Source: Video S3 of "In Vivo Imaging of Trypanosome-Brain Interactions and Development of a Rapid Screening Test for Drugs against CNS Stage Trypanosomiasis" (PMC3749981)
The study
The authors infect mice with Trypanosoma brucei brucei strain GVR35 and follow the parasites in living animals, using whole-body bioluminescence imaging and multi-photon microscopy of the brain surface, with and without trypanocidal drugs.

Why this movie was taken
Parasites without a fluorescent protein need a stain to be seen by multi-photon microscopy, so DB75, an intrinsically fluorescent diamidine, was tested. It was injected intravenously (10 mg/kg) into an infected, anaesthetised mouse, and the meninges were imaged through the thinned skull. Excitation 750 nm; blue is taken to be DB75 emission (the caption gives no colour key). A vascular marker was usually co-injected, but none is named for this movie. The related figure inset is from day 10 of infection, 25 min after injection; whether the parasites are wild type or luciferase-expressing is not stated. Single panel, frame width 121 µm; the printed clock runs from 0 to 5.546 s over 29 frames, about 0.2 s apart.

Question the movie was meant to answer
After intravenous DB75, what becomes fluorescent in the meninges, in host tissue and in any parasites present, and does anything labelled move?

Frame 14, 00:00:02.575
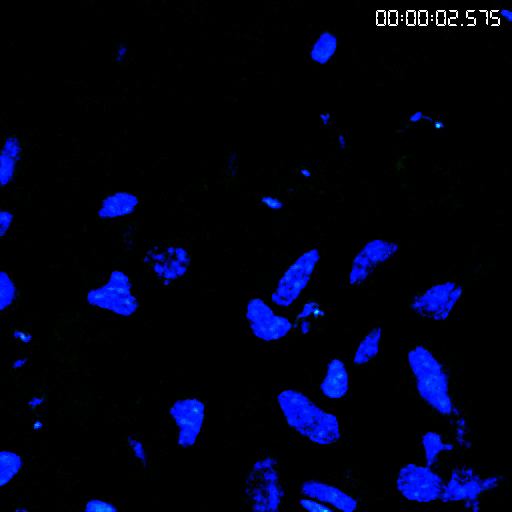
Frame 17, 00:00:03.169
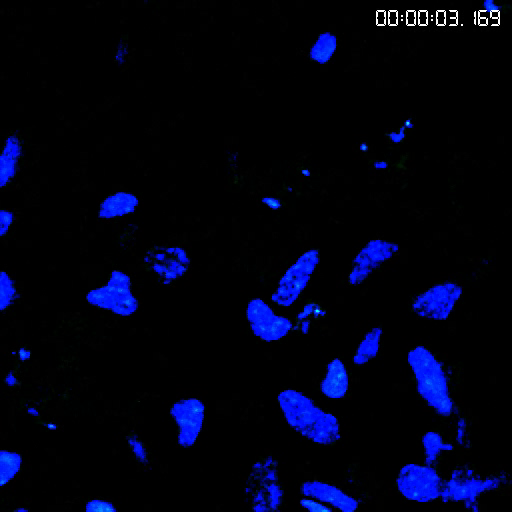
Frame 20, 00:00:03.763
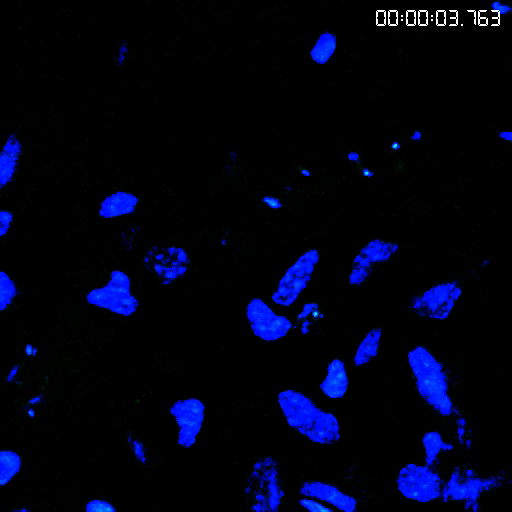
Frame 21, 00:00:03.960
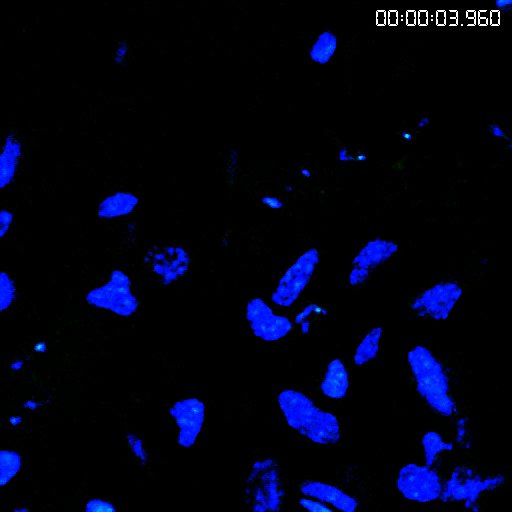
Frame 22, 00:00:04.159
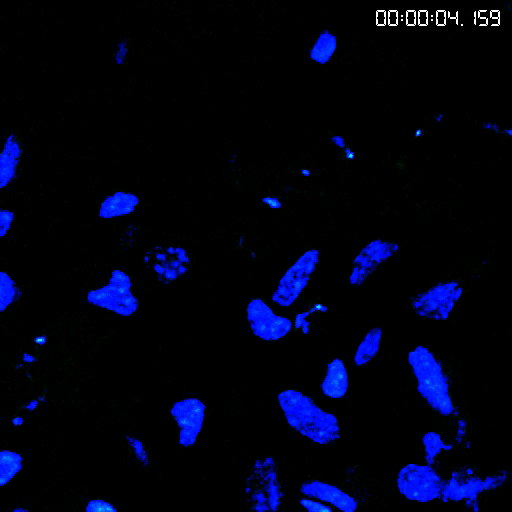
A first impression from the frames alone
Both cells fold up at the encounter, then re-extend and separate nucleus-first. In the frames, both nucleus-kinetoplast gaps are only about 2-3 µm at frame 19, the first frame after near-contact, and both are back to about 5-6 µm at frame 20, when the pairs move apart. The notes left passing versus turning back open. Simultaneous shortening adds that both cells bend or tilt strongly at once. The evidence conflicts: turning back needs the smallest displacement of every body and keeps the brighter kinetoplast on the outward side, while passing keeps the strand-joined cell heading inward. If the cells did turn back, contact between trypanosomes would be triggering reversal in living tissue (inference). I do not know of this being described in the meninges. Shortening in projection could also come from tilt, and this is a single encounter.

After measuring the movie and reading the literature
Two meeting parasites probably slip past each other
Two sleeping-sickness parasites meeting in the lining of a mouse's brain look briefly folded in one frame, but it is unclear which spots belong together there; this single meeting is better read as slipping past than as turning back, and two of four tracked parasites in the same movie turned around with no visible partner touching them.

A trypanosome stained with DB75 shows two spots, a nucleus nearer the front and a small kinetoplast near the rear, and their separation is a crude measure of how extended the cell is. The first reader saw two cells meet, both separations shrink at frame 19, and both recover as the cells part.

The limits come first. This is one encounter at five frames per second in one plane; identity cannot be tested directly, and the displacement test goes against the reading I prefer.

The reader's numbers reproduce if each kinetoplast is paired with its nearest nucleus: 2.9 and 2.7 µm, against 4.4-6.9 before and 5.2-5.5 after. But with four spots from two touching cells, the other pairing gives 7.0 and 6.8 µm, so nobody folds. A faint filament lies along one of those long links (median 38 against 12 on the alternative, spots masked at 9 px), though with a wider mask the test is undecided. Simultaneous folding is one reading of the frame, not a fact.

Passing or turning back? Turning back needs least movement, 31.8 µm against 41-42. Passing needs a 9 µm kinetoplast hop, when 90 hops elsewhere never exceed 5.4, and still swings one cell by 103 degrees. On the other side, the strand-bearing, bright-nucleus cell from the right matches the cell leaving left, and the strandless cell from the left matches the one leaving right. Turning back would flip the cells by 128 and 150 degrees together. I put passing at about 65% and turning back at about 30%.

If they did turn back, contact would still be untested as a cause. Away from the encounter, 2 of 4 tracked cells reversed polarity: the same right-hand cell at frames 8-10, with its nearest visible partner about 38 µm away, and the lower-left cell at frames 8-12, 9-10 µm from the nearest other nucleus. The lower-left cell shortened to about 3 µm in 3 of 26 frames. Two cells never reversed, and unseen partners out of plane are possible. Conversely, two independent turns in the same instant would be a coincidence.

The paper describes labelling and motility; Figure 5C inset shows stills and Figure S6 counts. Its other opened movies cannot resolve this. Whip-like inversion is reported for T. carassii in zebrafish tissue, and T. brucei beat reversal and reorientation in vitro. What remains new is small: 2 of 4 T. brucei turning in mouse meninges within about 0.4-0.8 s. Contact-triggered mutual reversal is not established.

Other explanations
(1) Both cells fold and turn back, about 30%. FOR: 31.8 µm total, no hop above 5.4. AGAINST: both flip by 128 and 150 degrees in 0.4 s and exchange strand and brightness. Contact as cause is UNTESTED even then: polarity changes of 120 degrees or more within 4 frames occurred in 2 of 4 tracked cells away from any visible contact (B, frames 8-10, 130 degrees, nearest visible partner about 38 µm; lower-left, frames 8-12, 139 degrees, nearest other nucleus 9-10 µm) and not in 2 of 4 (upper-left, A). The other way round: both cells turning independently in the same 0.4 s would be unlikely, so a true double turn would favour some shared cause (inference). Unlabelled or out-of-plane partners cannot be excluded for the solitary turns.
(2) Passing, with both gaps shortened by tilt (nearest pairing, 41.1 µm, max 9.3): allowed; included in the passing 65%.
(3) Image artefact (drift, splice, repeated frame): under 5%. The 0.2 s sampling is the real limit.

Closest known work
Nearest: PMC6759355 (passages read): T. carassii in zebrafish tissue invert direction by a 'whip-like' body flip or swim backward, and change direction after colliding with obstacles. Same: rapid flip in living vertebrate tissue. Differs: species, host, no parasite-parasite trigger.
PMC3499580 (passages read): T. brucei reverse beat in tight obstacles and reorient randomly without them; maximum speed 39 µm/s. In vitro; backward swimming, not nucleus-first departure.
PMC4752354 (passages read): in a blood film one trypanosome slows when its flagellar tip hits another; tumbling common.
PMC5570225 (passages read): fly-stage cells join clusters and reverse out.
PMC4400075 (passages read): dural T. brucei in mice, up-and-down motion through the plane, excursions measured; no encounter analysis in passages read.
PMC3358310 (passages read): T. brucei run-and-tumble.
Left as new: only a small example, 2 of 4 tracked T. brucei in mouse meninges turning within about 0.4-0.8 s.

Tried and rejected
Kinetoplast brightness as identity tag: ranges overlap (A 22-94, B 118-187; right 68-180, left 85-176), not decisive. Displacement as sole decider: favours turning back, conflicts with appearance. Filament test: favours the unfolded link at 7 and 9 px masks, undecided at 11 px. Drift, duplicates, splices: none. Automatic nearest-nucleus gaps in the left field mislinked blobs, so tracks were hand-assigned. Central cell: its spots merge with a host nucleus and were not measured. S2, S4, S5: resolution too low.

